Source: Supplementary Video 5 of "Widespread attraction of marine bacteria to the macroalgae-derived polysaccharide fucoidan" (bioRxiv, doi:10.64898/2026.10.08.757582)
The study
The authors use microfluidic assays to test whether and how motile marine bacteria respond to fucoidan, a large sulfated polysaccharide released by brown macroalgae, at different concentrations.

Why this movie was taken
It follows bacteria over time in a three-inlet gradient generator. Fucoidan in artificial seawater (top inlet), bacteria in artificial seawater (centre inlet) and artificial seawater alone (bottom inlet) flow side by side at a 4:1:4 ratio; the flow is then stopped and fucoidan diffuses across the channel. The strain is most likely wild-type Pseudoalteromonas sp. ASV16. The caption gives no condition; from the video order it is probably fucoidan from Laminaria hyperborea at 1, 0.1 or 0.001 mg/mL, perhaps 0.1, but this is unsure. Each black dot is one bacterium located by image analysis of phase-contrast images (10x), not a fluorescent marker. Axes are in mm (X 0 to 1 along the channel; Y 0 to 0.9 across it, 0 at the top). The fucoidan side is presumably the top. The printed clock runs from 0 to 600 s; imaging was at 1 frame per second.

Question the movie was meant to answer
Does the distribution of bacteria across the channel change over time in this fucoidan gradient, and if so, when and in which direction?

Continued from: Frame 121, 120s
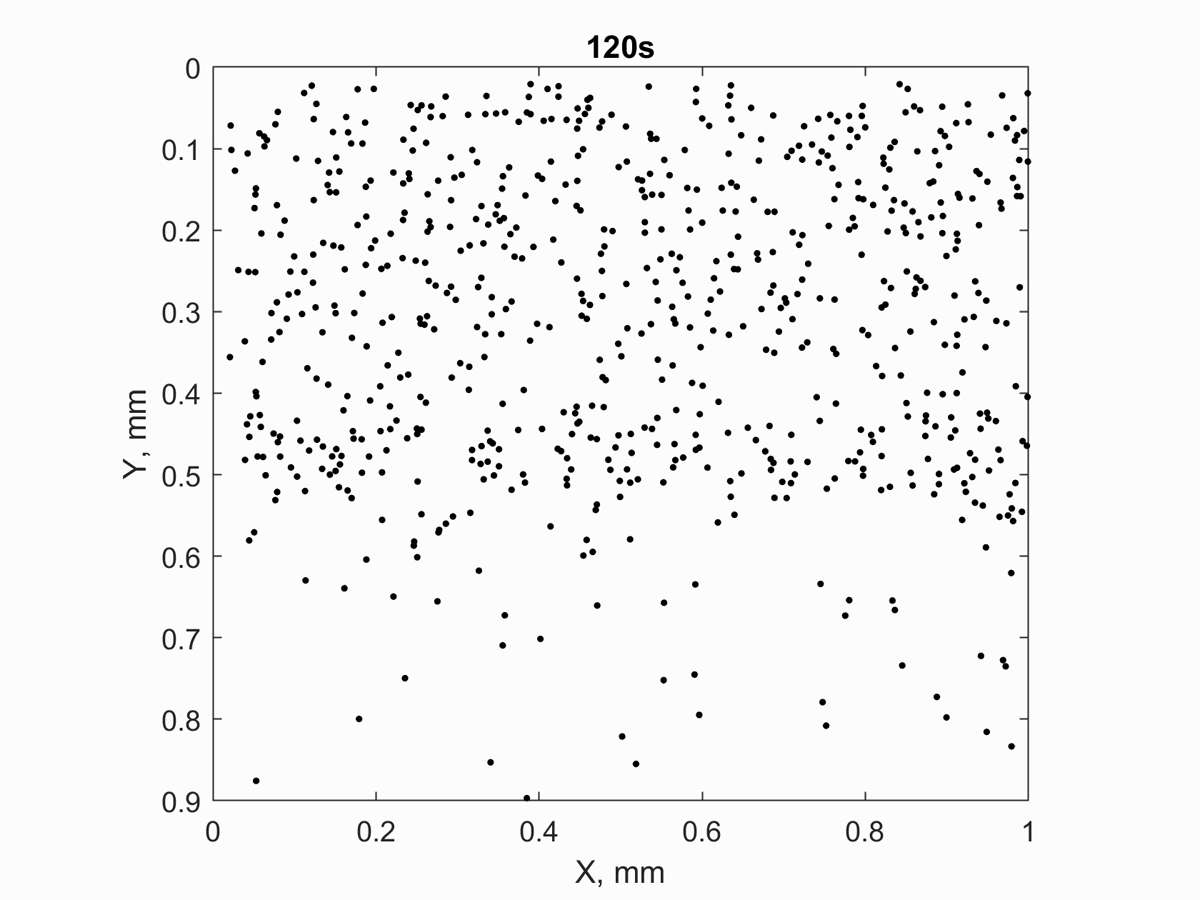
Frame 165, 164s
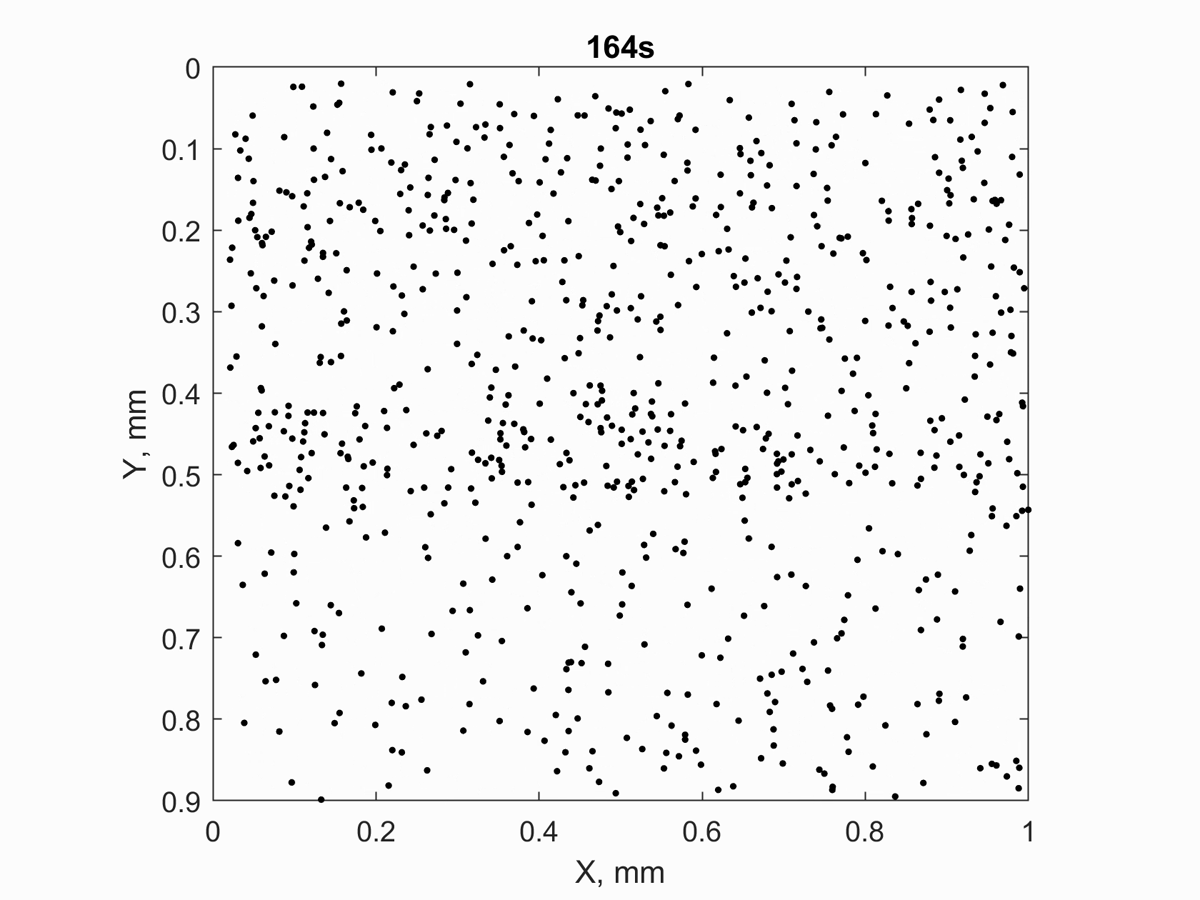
The bacteria are now crossing the central band and repopulating the seawater side, so the asymmetry is relaxing. Detected cells there rise from roughly 40 to about 160, appearing first just beyond the band, then reaching the far edge in numbers after about 135 s. The fucoidan side loses nearly 100 cells over the same period, fitting transfer of swimmers rather than better detection.

Whatever kept swimmers on one side has weakened. Long-range waves and slow mixing could explain the earlier scarcity, with no need for cells to turn back at the band. Fucoidan itself should still be graded across mid-channel, having probably diffused only tens of micrometres, so any attraction to it is too weak to confine the cells. A smaller companion attractant could instead have mixed away, or the cells' response could have declined.

The fucoidan side remains about twice as dense, so a mild bias or incomplete mixing is still possible. The central band stays in place, its clusters now without net drift, so flow did not carry cells across.

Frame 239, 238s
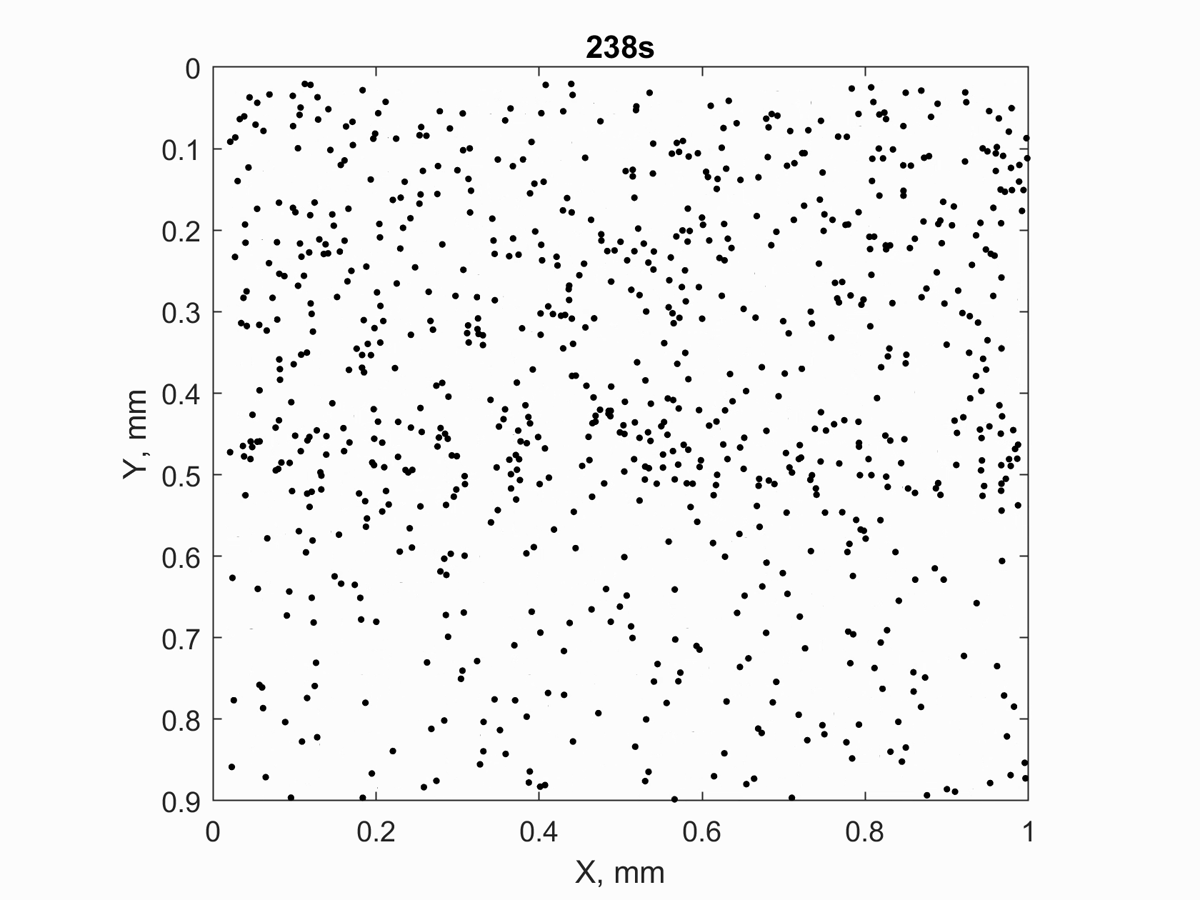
The bacteria first finish evening out and then move back toward the fucoidan side. Seawater-side detections keep rising to about 170–200 by 175–215 s, while the fucoidan flank thins to about 340, leaving it only about one and a half times as dense. From about 215 s the direction reverses: the seawater side falls to about 120–150 by 238 s and the fucoidan flank regains some 40–60 cells, so the difference is again about twofold.

This rebound matters. Unbiased mixing of an uneven population can only level it, so renewed separation points to an active bias, or to swimmers sloshing across the channel in long, partly synchronised waves. Slightly longer runs up a fucoidan gradient that is still steepest near mid-channel, or earlier reversals when leaving it, could draw cells back while still letting many cross. Total detections hardly change, so this is exchange between flanks and not a change in focus.

The central band neither widens nor shifts sideways. Its clusters wander a few tens of micrometres back and forth along the channel, as expected of non-swimmers in nearly still water.

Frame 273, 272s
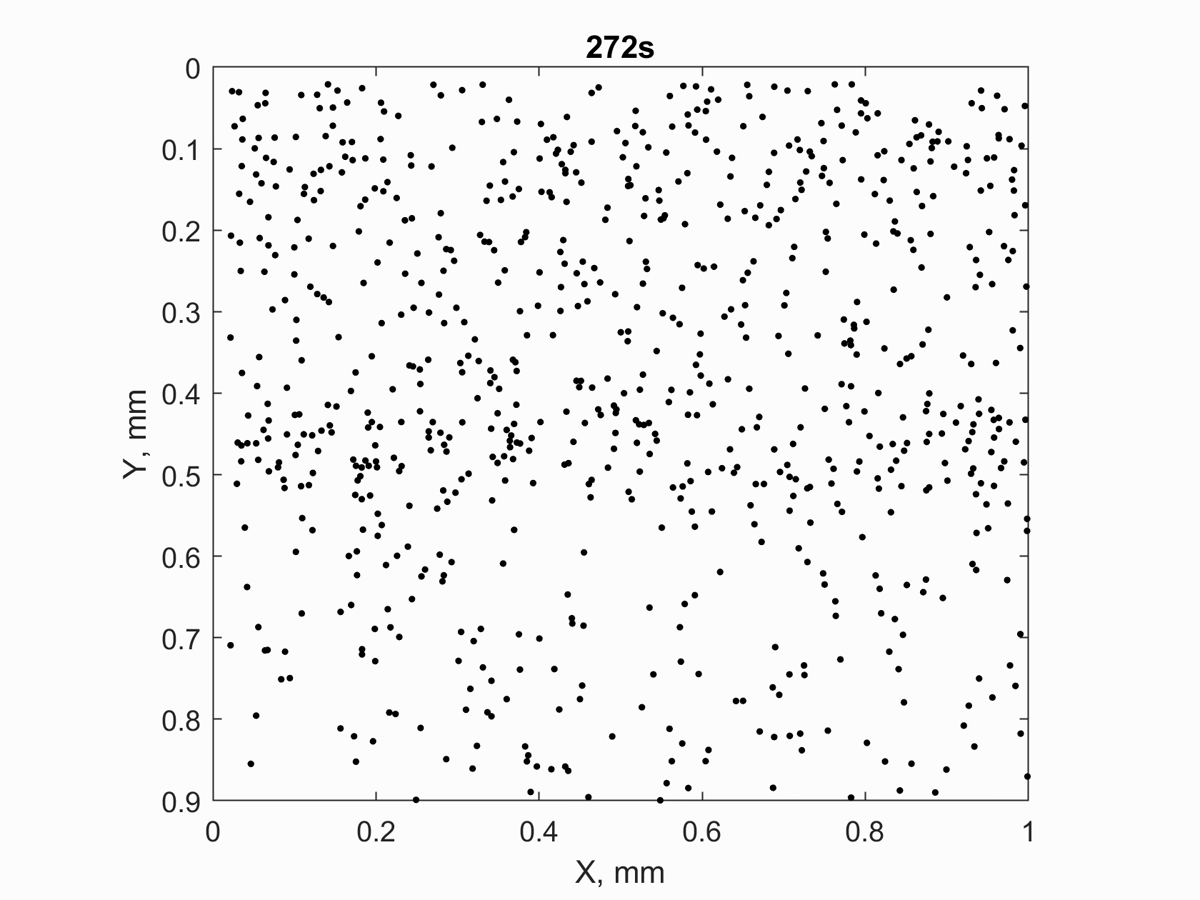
The bacteria continue to move back toward the fucoidan side, which strengthens the case for an active bias. Seawater-side detections fall from about 150 to near 120, with short rises such as the 141 at the end, while the fucoidan flank gains about 30 cells. The flank is now more than two and a half times as dense, and the step still lies at the central band.

Swimmers repopulated the seawater side in under a minute earlier, so the cells remain able to cross; unbiased exchange would narrow the difference, yet it widens. Both flanks are still turning over. Local crowding and thinning, such as sparser cells near the far seawater edge at about 260 s, come and go within seconds on top of this slower trend. The step needs little steering: for plausible run lengths, a drift of a few micrometres per second up the gradient across the band would probably suffice. Slower swimming in fucoidan could also raise density there without chemotaxis, though at low concentration added viscosity is probably slight.

Recognisable clusters in the band barely move, so its cells remain passive markers of nearly still water.

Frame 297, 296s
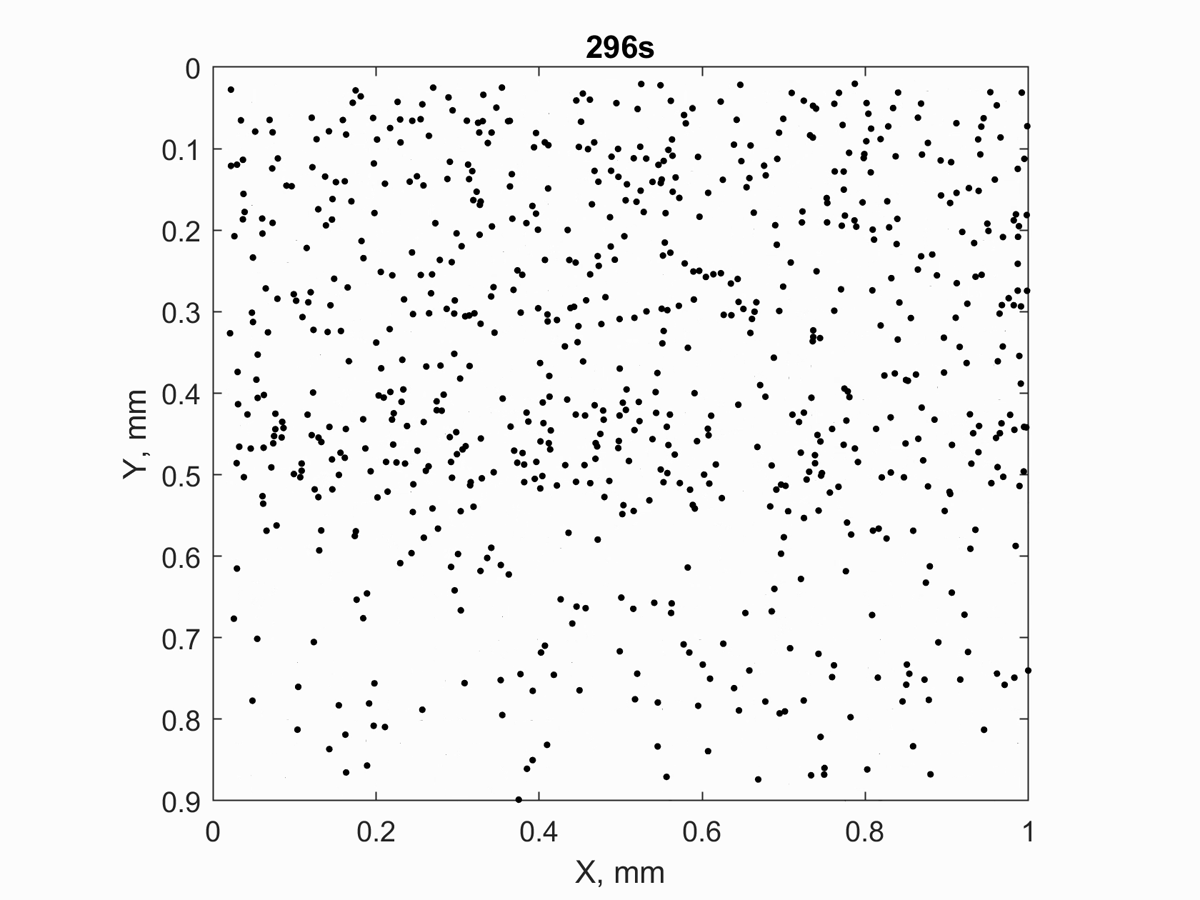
The bacteria keep a bias toward the fucoidan side that is now nearly threefold and still strengthening slightly. Seawater-side detections average about 120 at the start and about 105 at the end, with wide fluctuation, so the slow withdrawal from that flank is levelling off. On the fucoidan side, crowding between 0.2 and 0.3 mm at about 284 s disperses within seconds, as expected of moving swimmers rather than a settled population.

A ratio that settles need not mean a fixed gradient. If drift scales with gradient steepness, slowly spreading fucoidan would weaken the pull but extend it over a longer distance, leaving the ratio between flanks similar while smoothing the step. No such smoothing is evident yet, but the persistent central band hides exactly where swimmer density changes. Its clusters shift about 30 µm along the channel without moving sideways. Slower swimming in fucoidan remains an alternative, since separating it from chemotaxis would require tracks showing speed and turning.

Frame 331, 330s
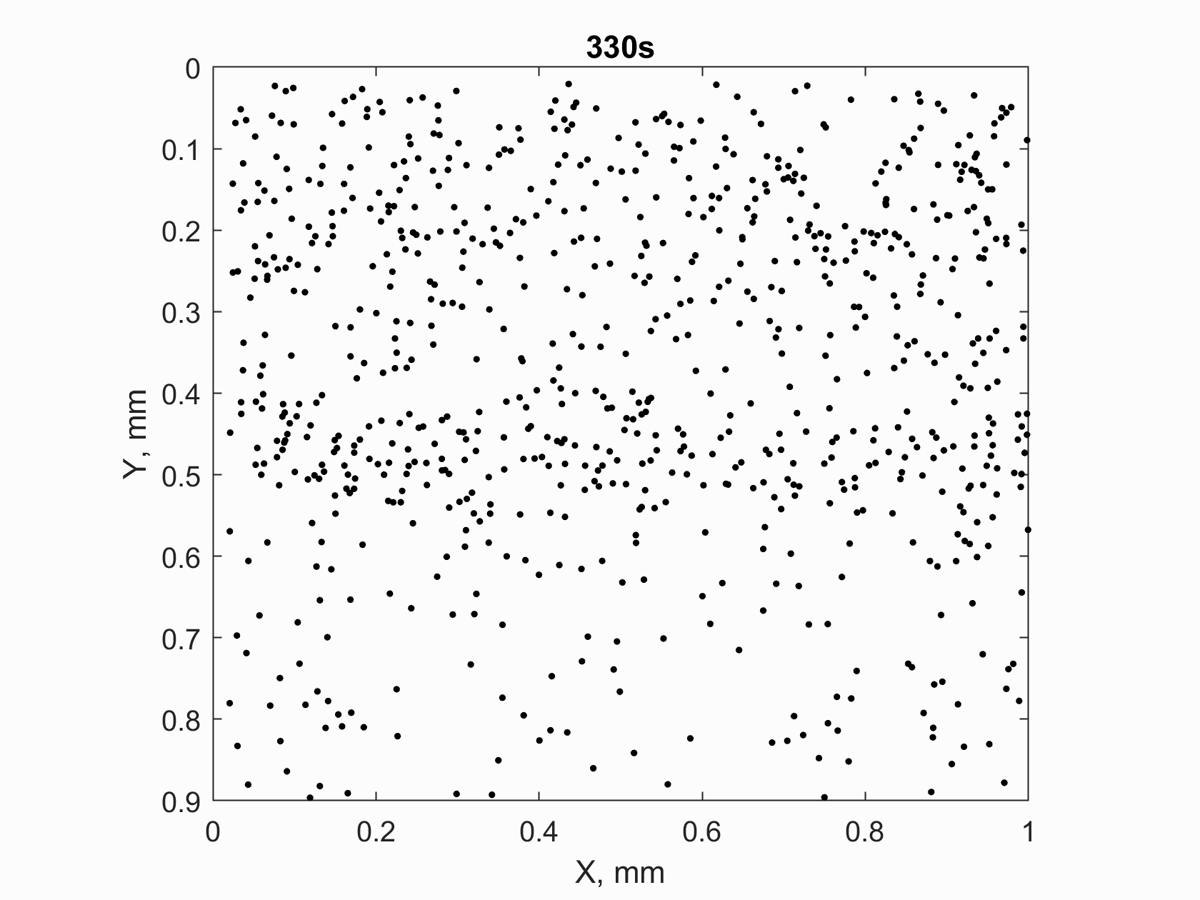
The bacteria now hold a stable bias of just over threefold toward the fucoidan side, with no net transfer in either direction. Seawater-side detections fluctuate around 85–115, the lowest since the flank was repopulated, and the fucoidan flank holds about 430 cells. Its 0.3–0.4 mm zone fills at about 320 s and thins again by 330 s, like earlier passing swings, as expected of swimmers turning over.

Persistence now helps narrow the cause. A small companion molecule should have largely levelled across 0.9 mm by about five minutes, whereas a large polymer would probably have spread only about 0.1 mm. A density step that rebuilt after the early relaxation, and is still centred on mid-channel, therefore fits fucoidan itself better. It also argues against the earlier idea that the response had simply declined: in well-studied bacteria, adaptation resets the baseline but preserves gradient sensing. Slower swimming in fucoidan would also persist, so it remains possible.

The central band, probably non-swimmers, neither widens nor shifts sideways.

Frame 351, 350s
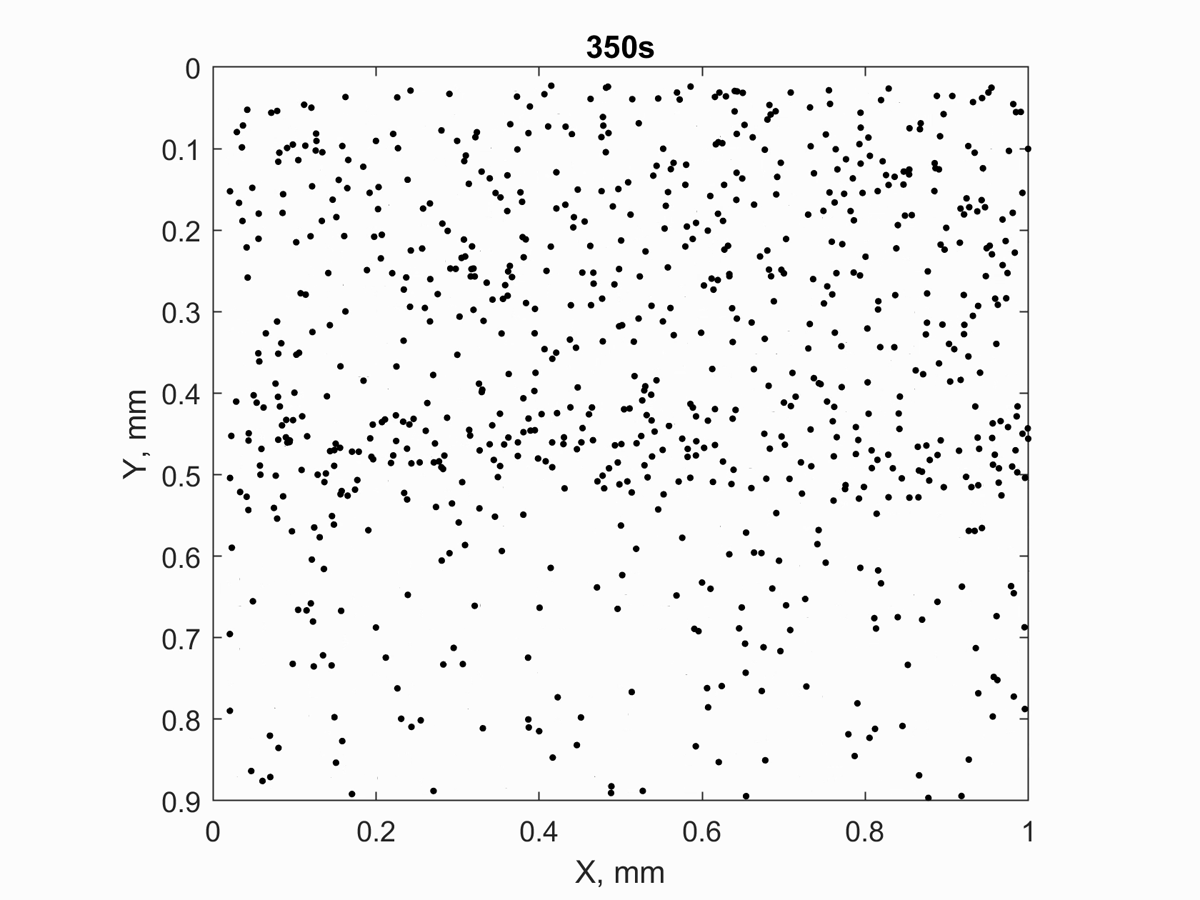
The bacteria show no net redistribution over these 20 s, so the bias toward the fucoidan side persists. Seawater-side detections stay around 95–120 without a trend, and the fucoidan flank remains about three times as dense. Local crowds within that flank form and dissolve within seconds, as expected of swimmers that are still running and reversing.

The shape of the distribution is informative. Cells spread fairly evenly from the fucoidan-side edge to about 0.3 mm and thin only modestly from there to the band, rather than piling up at the wall, as expected if they feel little gradient near the edge and are biased mainly while crossing mid-channel. Uneven focus across the channel could also lower detection on one flank, but it would more likely give a gradual slope than a drop beside the central band. Slower swimming in fucoidan would give the same step, so that alternative remains open. The band of probable non-swimmers stays in place, again giving no sign of sideways flow.

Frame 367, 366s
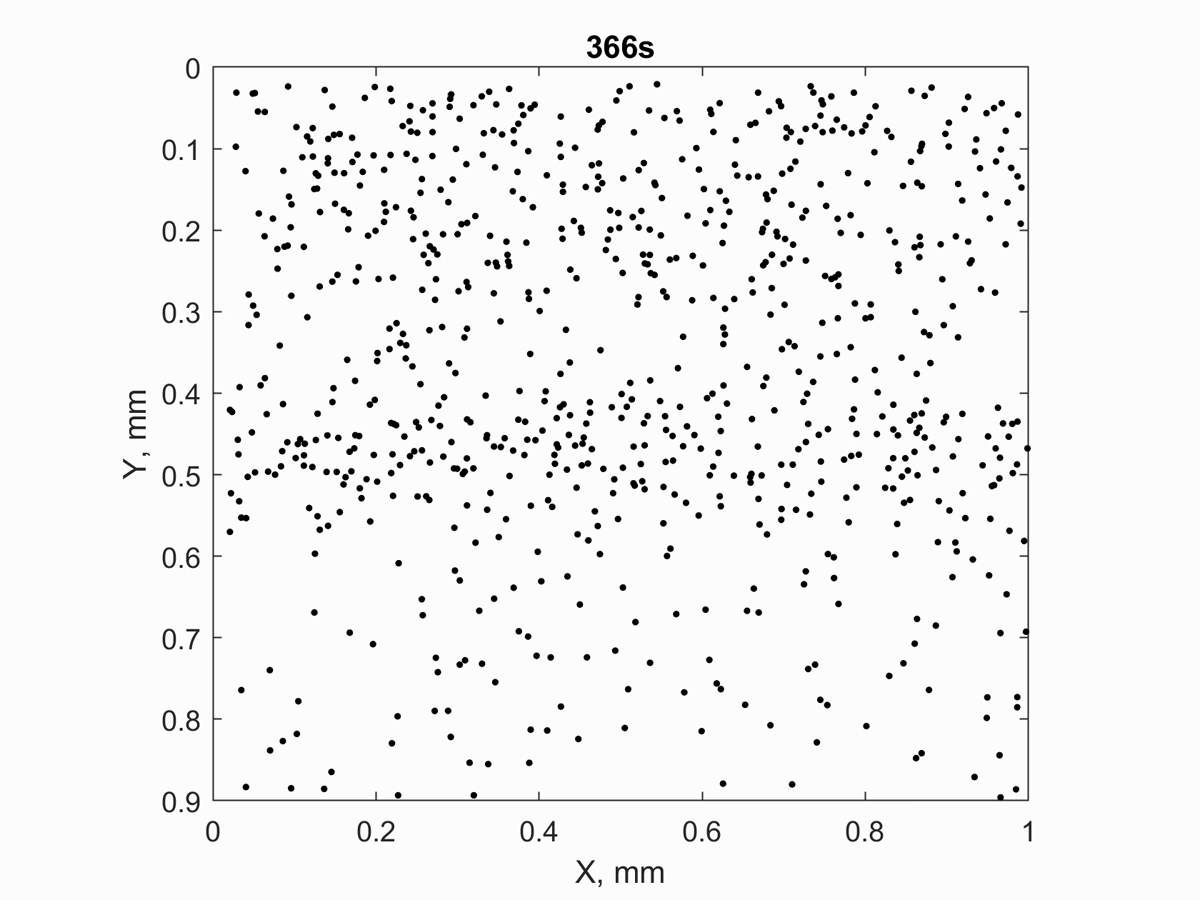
The bacteria again show no net redistribution, so the mild bias toward the presumed fucoidan side persists. Seawater-side detections stay close to 110–130, without a trend. On the fucoidan flank, the 0.3–0.4 mm zone fills and thins repeatedly, ending sparse while the outer 0.25 mm is crowded; because such crowds and gaps last only seconds, this reads as swimmers running and reversing rather than renewed accumulation.

The seawater-facing margin of the central band looks slightly ragged from about 358 s, with some more cells at 0.53–0.6 mm. The gain barely exceeds frame-to-frame variation, so it does not yet show the step smoothing as fucoidan diffuses.

Few individual dots within the band can be matched over these 16 s. Earlier notes leaned too heavily on it as a purely passive marker: it probably mixes non-swimmers with crossing swimmers, and only its fixed overall position still argues against sideways flow.

